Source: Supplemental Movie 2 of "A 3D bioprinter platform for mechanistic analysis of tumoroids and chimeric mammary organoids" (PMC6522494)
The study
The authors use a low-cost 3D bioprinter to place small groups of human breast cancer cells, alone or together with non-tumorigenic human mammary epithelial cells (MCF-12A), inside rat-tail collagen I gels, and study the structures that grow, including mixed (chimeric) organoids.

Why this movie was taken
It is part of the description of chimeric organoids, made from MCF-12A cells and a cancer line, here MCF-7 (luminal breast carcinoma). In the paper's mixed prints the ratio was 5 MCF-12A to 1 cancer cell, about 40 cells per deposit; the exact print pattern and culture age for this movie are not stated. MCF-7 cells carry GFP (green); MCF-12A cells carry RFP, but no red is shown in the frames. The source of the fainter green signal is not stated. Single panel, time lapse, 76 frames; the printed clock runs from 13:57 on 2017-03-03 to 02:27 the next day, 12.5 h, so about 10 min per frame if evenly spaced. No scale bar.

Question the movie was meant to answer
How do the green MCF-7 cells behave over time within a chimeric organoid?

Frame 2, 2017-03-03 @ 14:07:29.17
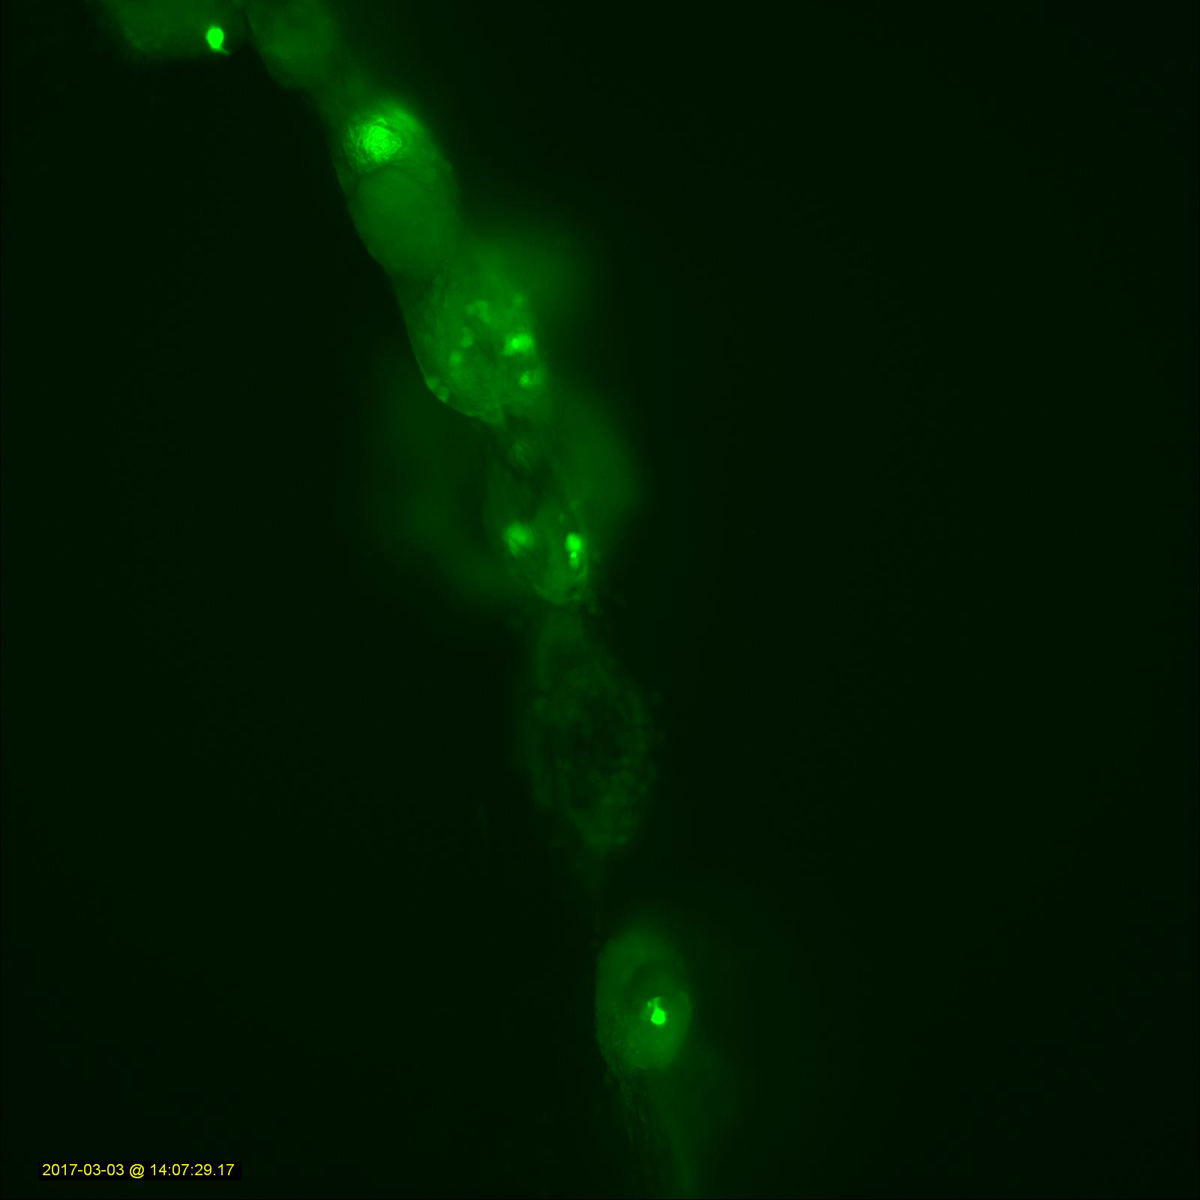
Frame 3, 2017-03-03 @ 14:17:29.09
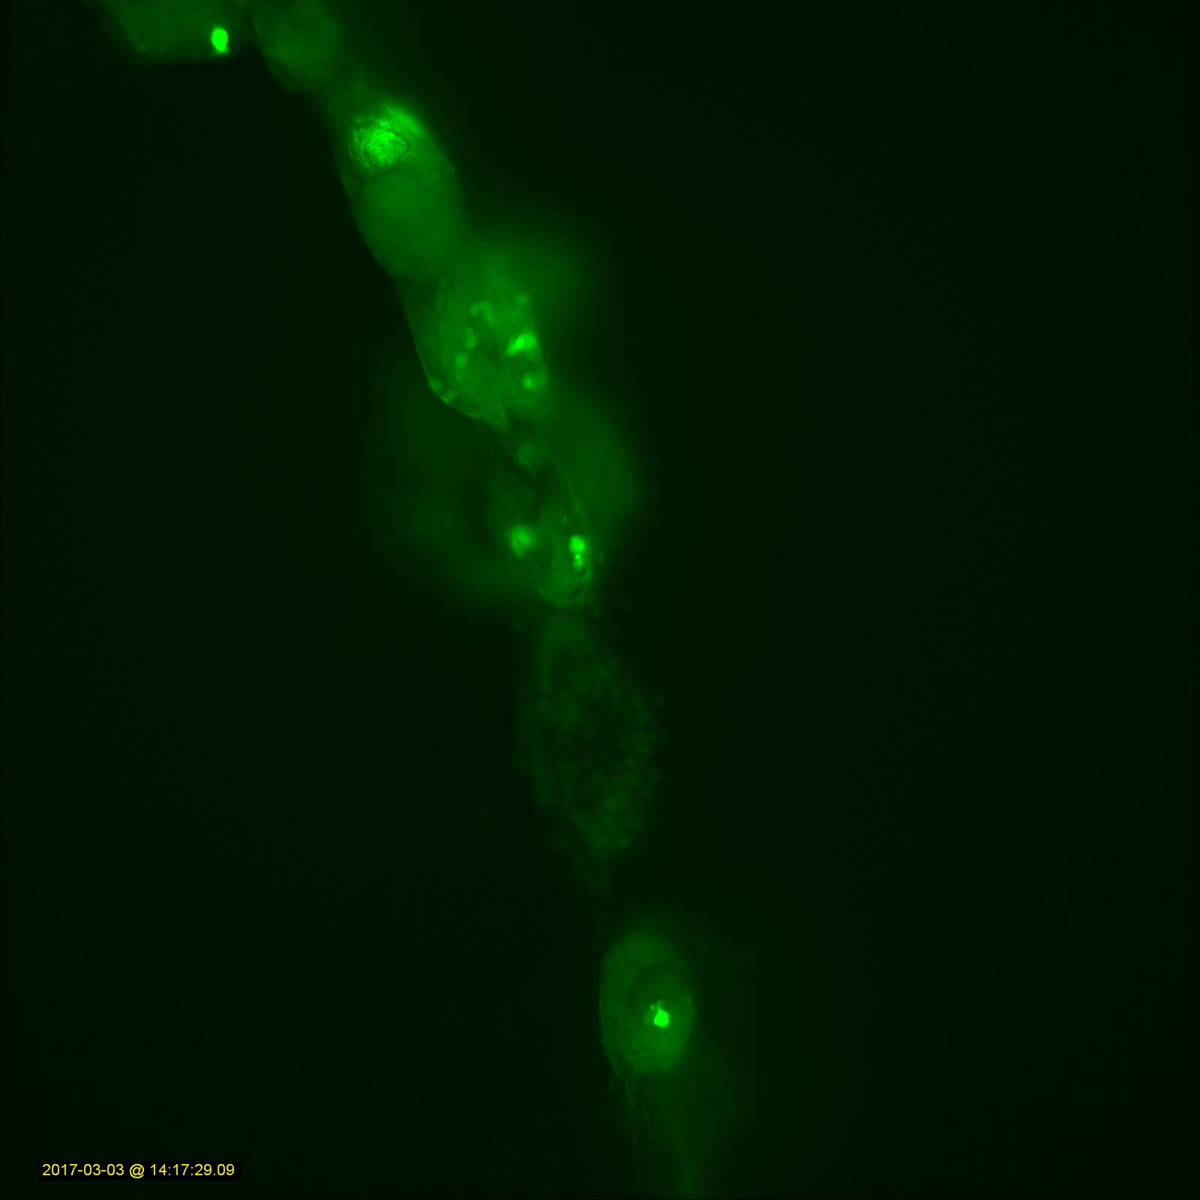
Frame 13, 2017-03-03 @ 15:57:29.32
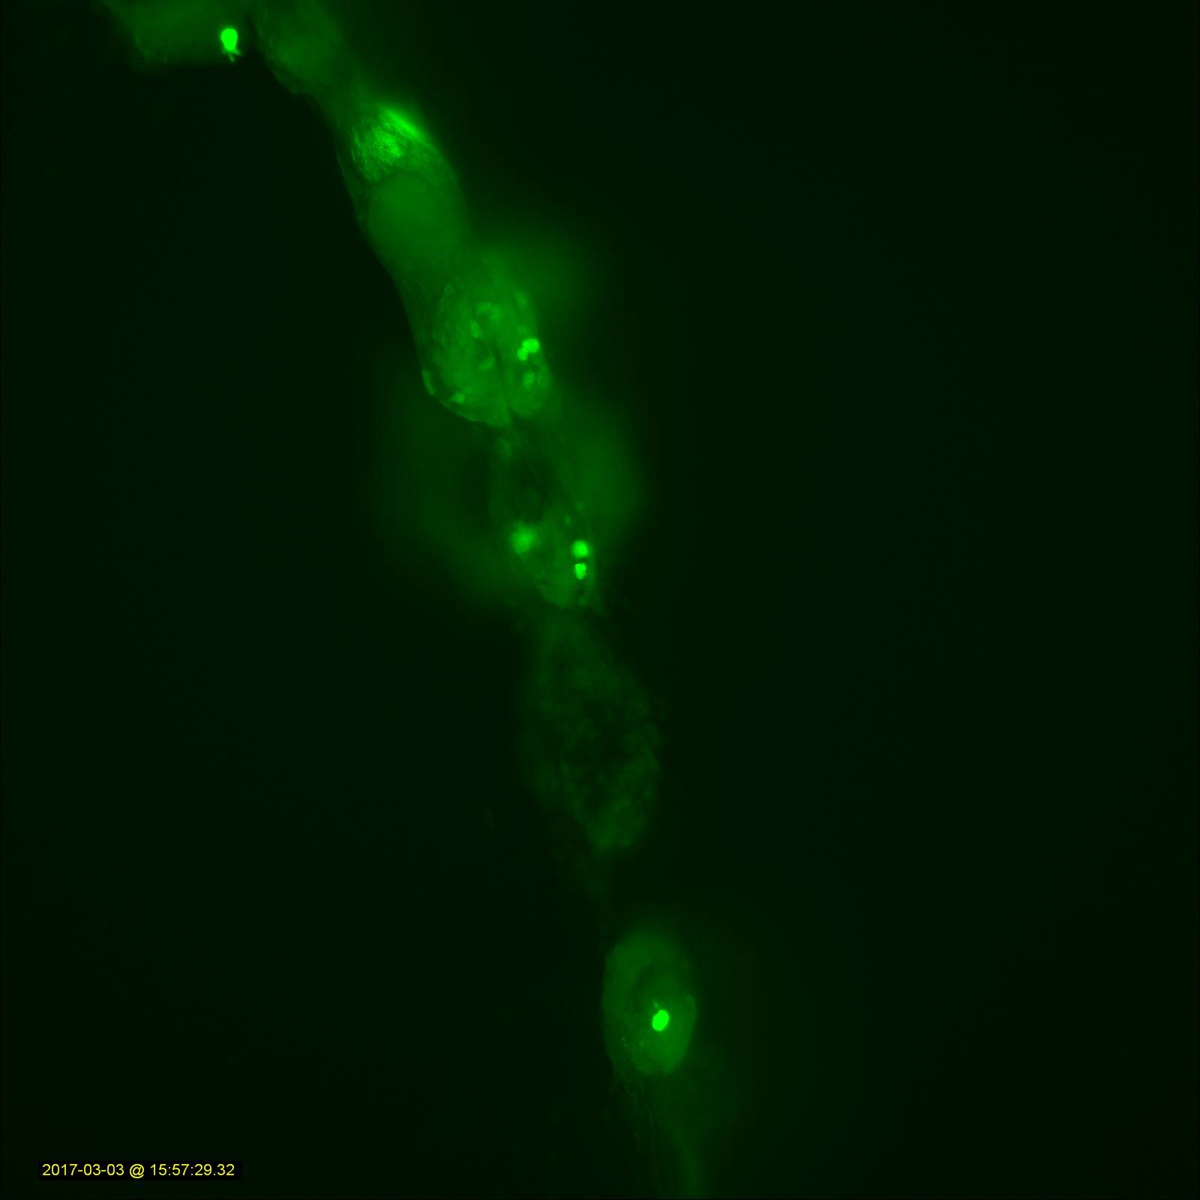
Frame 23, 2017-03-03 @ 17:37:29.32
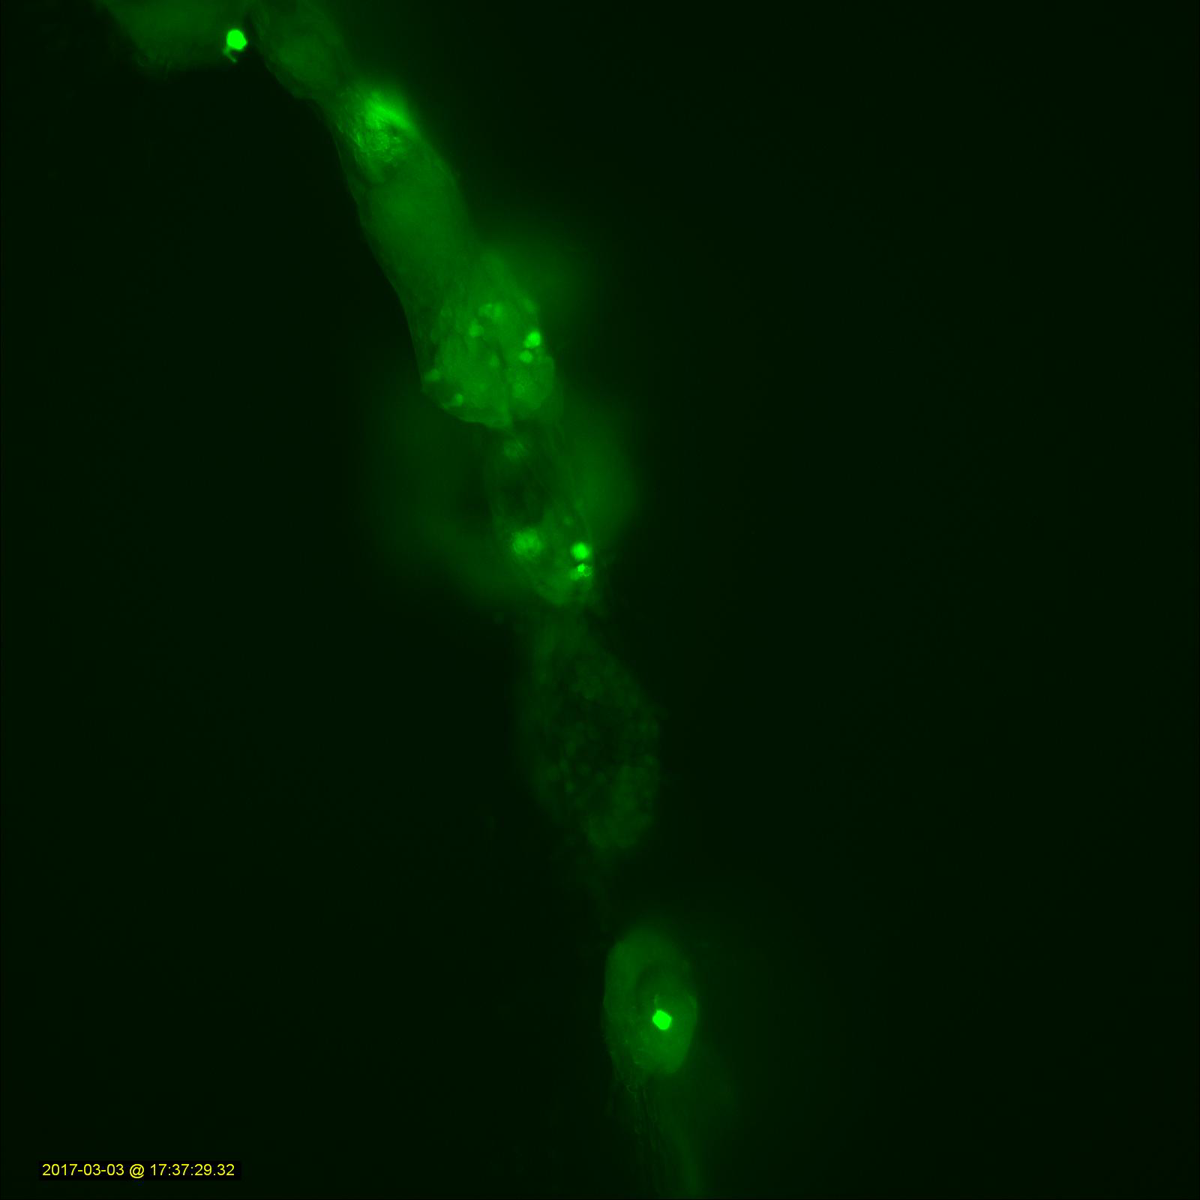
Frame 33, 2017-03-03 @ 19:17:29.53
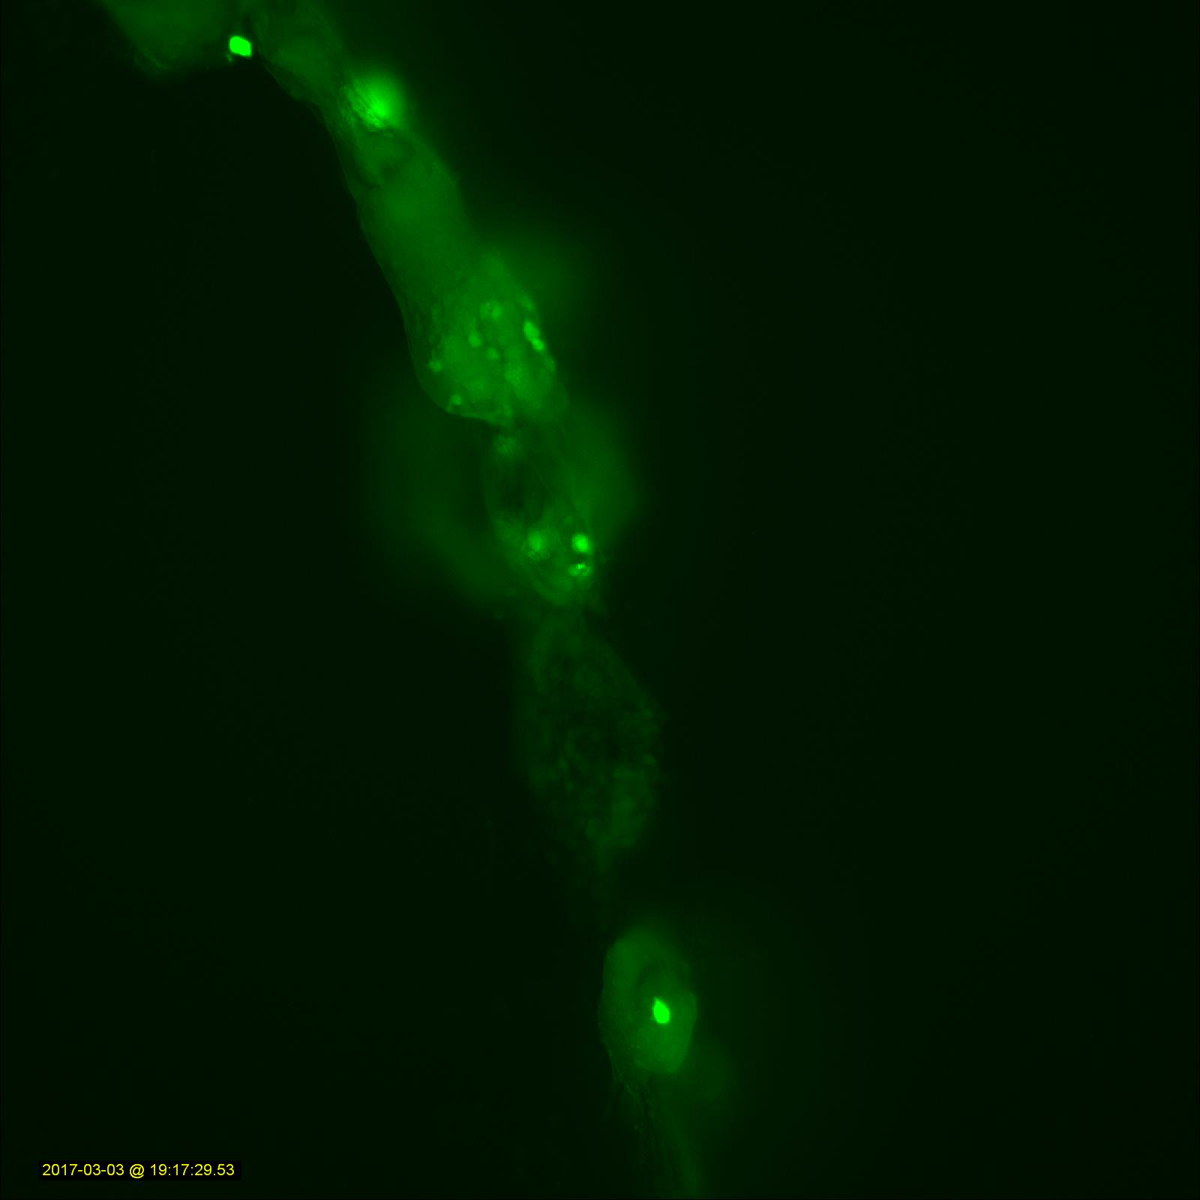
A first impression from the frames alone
A dense MCF-7 patch relocates as a group to the narrow end of its host and then stops. Frames: the patch shifts up the chain and condenses into a knob by about frames 31-33, leaving a dim smooth area behind, and the knob then stays put to frame 76. The surrounding tissue does not move with it. Inference: this may be cohesive sliding driven by tension or sorting of MCF-7 from MCF-12A. The clear arrest at a constriction is unusual for random rearrangement and suggests a geometric or mechanical trap.

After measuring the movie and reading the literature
Green glow shifts; a group slide is unproven
In one mixed breast organoid the brightest green area shifts about 35-40 pixels along its host and then stays there, but none of 42 points of visible texture in the original patch makes that trip, so a group of cancer cells sliding into a narrow trap is not shown.

What decides between rolling and true movement, a depth series with the red channel, does not exist for this movie, and the event is a single one in a single host. That limits everything below.

Something real happens. Once a stage shift in the first five frames is removed, the centre of the bright green area moves about 35-40 pixels up its host in two steps, around frames 13-16 and 26-32, then wanders about 10 pixels until the end. Nearby host walls drift slightly the other way.

A group of cells sliding is not what the visible structure shows. Of 42 points tracked across the original patch, none goes up with the brightness and 39 stay within 12 pixels. The same measurement follows a climbing spot in the same host over 33 pixels and a synthetic sliding patch. Instead there are two bright bodies early on, a sharp whorled patch and a blurrier streak beside it. The brightest point jumps between them at frames 12-13, and then slides smoothly to the final knob. The patch's own texture fades in place by frame 28. There is no net condensation.

My preferred reading, by inference, is a clump turning over or rearranging in depth. One result goes against being firm: texture at the streak also stays still while its brightness moves, in 18 of 18 tracks, which withdraws my first statement that the streak visibly travels. A bright mass truly moving behind a static host layer would look like that, and a simulation confirms it. The same simulation predicts that the core texture should survive, and it largely does not. The two readings are close: about 40% and 35%.

The trap is weaker still. The knob rests on a tapering shoulder 30-50 pixels short of the narrowest waist. At least one small spot elsewhere in the host climbs and halts with no neck nearby. In the only other movie, of another cancer line, the one large cluster stays in its bulge and drifts with the structure. Tension and sorting are untested.

The paper says only that both lines actively migrate inside MCF-12A organoids; its figures and supplement are static. The nearest opened work, PMC10903482, reports collective motion, rotation and jamming in normal mammary organoids. What is left as new is small: the possibility that a cancer clump in a normal host does the same.

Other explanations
1) A deeper bright mass really translates behind a static textured layer (about 35%, raised after the added test). For: a simulation of a moving glow under static texture gives zero texture displacement, as seen (0 of 42 seeds); the brightness peak moves smoothly in frames 13-34; lower-region texture persists (NCC 0.63, frames 6 to 33). Against: the same simulation keeps home texture at NCC 0.97, the real core falls to about 0.27, though unmodelled haze could lower it; the peak jumps at frames 12-13.
2) Two separate groups, one dimming or leaving focus, the other brightening (about 15%). For: two bodies early. Against: near-constant total light.
3) Visible cohesive slide into a geometric trap (about 5%). For: plateau after frame 34; a frame-6 template matches frame 33 at (-14,-38), NCC 0.52-0.65. Against: that match is within the null (false matches 0.35-0.83); 0 of 42 seeds; stops short of the waist; n=1.
4) Stage or focus artefact (about 5%). Against: shift over by frame 5, other regions keep sharpness.

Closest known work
PMC6522494 (source, opened): same movie, general claim of active migration; this event not described. PMC10903482 (nearest independent work, opened in passages): human mammary organoids in collagen show collective back-and-forth motion in branches, rotation in alveoli and jamming at tips; same class of motion and stopping, but normal cells with tracked nuclei, and jamming there leads to reversal. Left as new: only that a cancer-cell clump in a normal host might do this, unproven. PMC6180647 (opened in passages): MCF-12A cells from adjacent prints intermingle; no cancer cells. PMC8115695 (abstract only): collective motion creates tension in collagen; normal cells.

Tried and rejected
Stage drift. Integer frame-to-frame tracking hides slow drift; replaced by subpixel 4-frame tracking with synthetic and real moving controls. Dense optical flow showed no upward flow but had no control, so not relied on. My own claim that the streak visibly moves: withdrawn, 0 of 18 tracks. The (-14,-38) texture match: within the null. Condensation: rejected by radius of gyration. Host widths after frame 31 are inflated by glow, so frame 6 widths were used.

